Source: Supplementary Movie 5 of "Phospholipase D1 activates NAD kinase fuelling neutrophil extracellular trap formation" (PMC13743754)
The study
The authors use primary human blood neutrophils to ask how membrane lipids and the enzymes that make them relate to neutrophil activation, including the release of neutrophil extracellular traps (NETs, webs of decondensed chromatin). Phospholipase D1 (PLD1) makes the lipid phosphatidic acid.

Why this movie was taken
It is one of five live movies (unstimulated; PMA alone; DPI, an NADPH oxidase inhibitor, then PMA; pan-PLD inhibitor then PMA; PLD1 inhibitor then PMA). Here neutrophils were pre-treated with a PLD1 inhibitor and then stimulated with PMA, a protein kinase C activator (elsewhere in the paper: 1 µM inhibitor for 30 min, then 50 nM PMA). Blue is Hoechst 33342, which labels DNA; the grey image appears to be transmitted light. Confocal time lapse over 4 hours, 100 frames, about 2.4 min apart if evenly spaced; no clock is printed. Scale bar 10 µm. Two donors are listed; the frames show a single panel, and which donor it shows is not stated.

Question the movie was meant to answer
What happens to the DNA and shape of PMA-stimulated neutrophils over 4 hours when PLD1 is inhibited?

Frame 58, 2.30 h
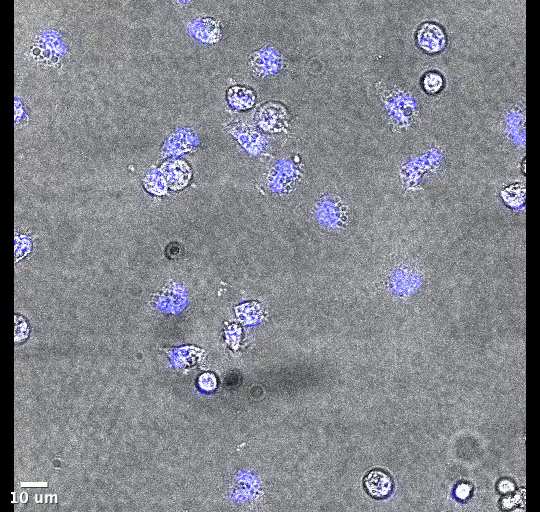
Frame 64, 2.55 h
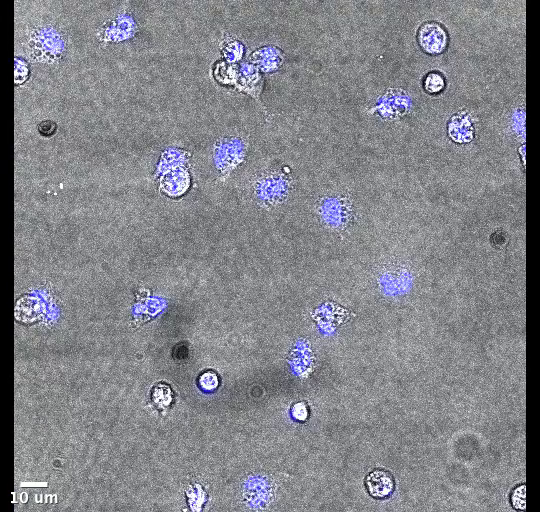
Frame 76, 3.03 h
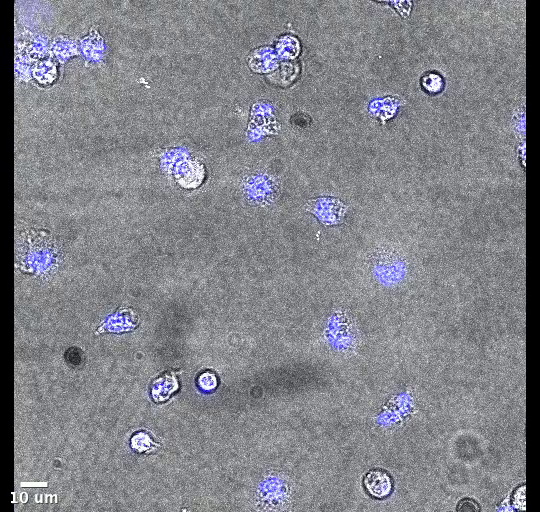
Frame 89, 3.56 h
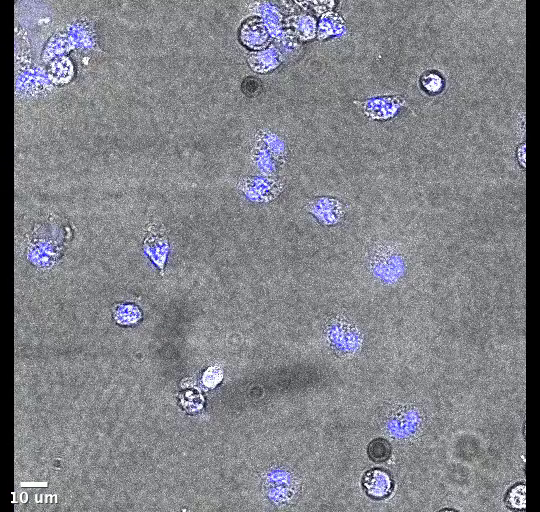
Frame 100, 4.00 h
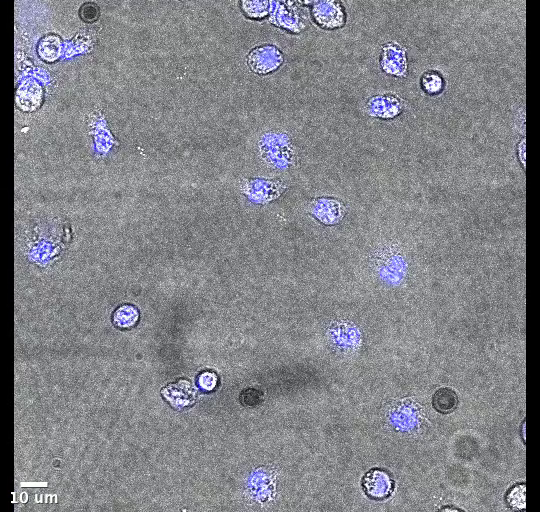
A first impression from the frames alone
A crawling neutrophil apparently hauls a rounded neutrophil about 50 µm. Seen: the rounded, dark-rimmed cell barely moved for over an hour, then travels about 50 µm in 25 min with one spread cell always attached. The visitor changes position around it and has a ragged outline. Inference: strong cell-cell adhesion plus traction moves a weakly attached partner toward an existing pile. This would be a way to collect failing cells without engulfing them. The rounded cell might instead be moving itself.

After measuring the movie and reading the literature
Crawling neutrophils appear to carry rounded neutrophils
In three movies, one clear case each, a rounded neutrophil travels 38 to 57 µm while stuck to a crawling neutrophil, and in two of the three it had stayed in place for about an hour beforehand.

Neutrophils given PMA normally stop, swell and release chromatin. With a PLD1 inhibitor they keep crawling and bumping into one another for hours, and some round up and stay in place. The first reader saw one such rounded cell apparently hauled away by a neighbour.

What could not be tested comes first: no membrane dye, force measurement, adhesion block or viability dye is available, so who pulls whom, how they stick and whether the rounded cell is dying are unknown.

The movement is real. The rounded cell moved 3.4 µm net in 61 min, then 52 µm in 29 min (frames 77-89). Registration drift was below a pixel and static neighbours stayed put. A ragged spread cell was attached or beneath it, while its own rim stayed smooth. The partner was sometimes ahead, sometimes behind and often at the side, so "carries" fits better than "hauls".

There are three clear events in three inhibitor movies. The strongest is with the pan-PLD inhibitor: a rounded cell moved 0.4 µm net over 65 min, was touched at frame 29, and travelled 57 µm in the next 29 min. With DPI, a rounded cell and one partner moved 38 µm in five frames and joined a clump; whether it was still beforehand was not established. The behaviour is therefore not specific to PLD1 inhibition. It was not seen in sampled frames with PMA alone or without stimulus, but cells hardly travel there, so that is no real test.

Several results go against a simple story. The main pair was joined for about 45 min before moving. In the pan-PLD movie only 1 of 8 contact tracks moved far, and touching cells stepped no more often than lone ones (9% against 10%). In the main movie one fast ring-tracked cell had no neighbour, and a small round cell travelled about 173 µm with no visible partner. A floating disc near the pair moved in a different direction, which makes flow unlikely but, being one disc, does not exclude it. The rim sharpened before departure, which may mean loosening or focus change.

That neutrophils collect failing cells this way is unsupported: no viability marker, and delivery to a clump in two of three events.

The paper cites the movies once, for NET formation, and its searched text and supplements do not describe this; Supplementary Fig. 2, fixed cells, was not opened. The nearest work opened is Dictyostelium carrying beads (PMC6364505). What is left as new is that both carrier and cargo are neutrophils. I judge it a modest new case of a known kind.

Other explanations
1. Flow or drift of a loose cell (about 0.1). FOR: the 173 µm partnerless traveller, frames 58-73. AGAINST: during the event a nearby floating dark disc, probably a red cell, moved (-13.5, -12.7) µm while the cell moved (+24.2, -51.5) µm, mean step cosine 0.07. Both shared an upward component, so one disc weakens but does not fully exclude flow. In pan-PLD the cell was still until touched.
2. The rounded cell moves itself and the partner is the passenger (about 0.15). FOR: the partner is behind at 78-79; no force was measured. AGAINST: no visible pseudopod; pan-PLD motion begins at contact.
3. Identity swap, stage drift or splice (about 0.05). AGAINST: continuous track, drift at most 0.3 px. The 2.4 min sampling leaves partner identity inferred.
4. Specific to PLD1 inhibition: rejected, since clear events also occur with DPI and pan-PLD inhibitor. Whether inhibition merely keeps cells motile long enough is inference.

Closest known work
PMC6364505 (opened, passages), nearest: Dictyostelium cells carry microbeads by nonspecific adhesion. Beads stay still until touched; carried beads move about 4 µm/min, free cells about 5.5. The authors mention leukocytes as a future option. Same: still cargo moves once a crawling amoeboid cell sticks to it. Left as new: the cargo and apparent carrier are both human neutrophils.
PMC4965216 (opened, passages): antibody-induced homotypic aggregation of human neutrophils. Same: neutrophils stick together. Differs: carrying not described in the passages read.
PMC7372224 and PMC8298094 (abstracts only): swarms and clusters. Same: neutrophil piles. Differs: growth is attributed to chemoattractant signals or pioneer cells.
PMC10511239 (abstract only): neutrophils burrow into apoptotic hepatocytes. Differs: no transport.
Uropod-mediated capture of bystander lymphocytes is a recalled lead only; one search did not retrieve it.

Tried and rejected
- Stage drift: at most 0.3 px.
- Flow: one nearby disc moved in a different direction; judged unlikely, not excluded.
- Simple towing with the partner in front: rejected, position varies.
- PLD1 specificity: rejected.
- Contact as sufficient cause: rejected (about 45 min contact before motion; 1 of 8 contact tracks moved in pan-PLD).
- Automated counting of carry events: too coarse, abandoned as a rate estimate.
- Nine literature searches gave no direct report of a neutrophil carrying a neutrophil; open papers' titles and abstracts only.

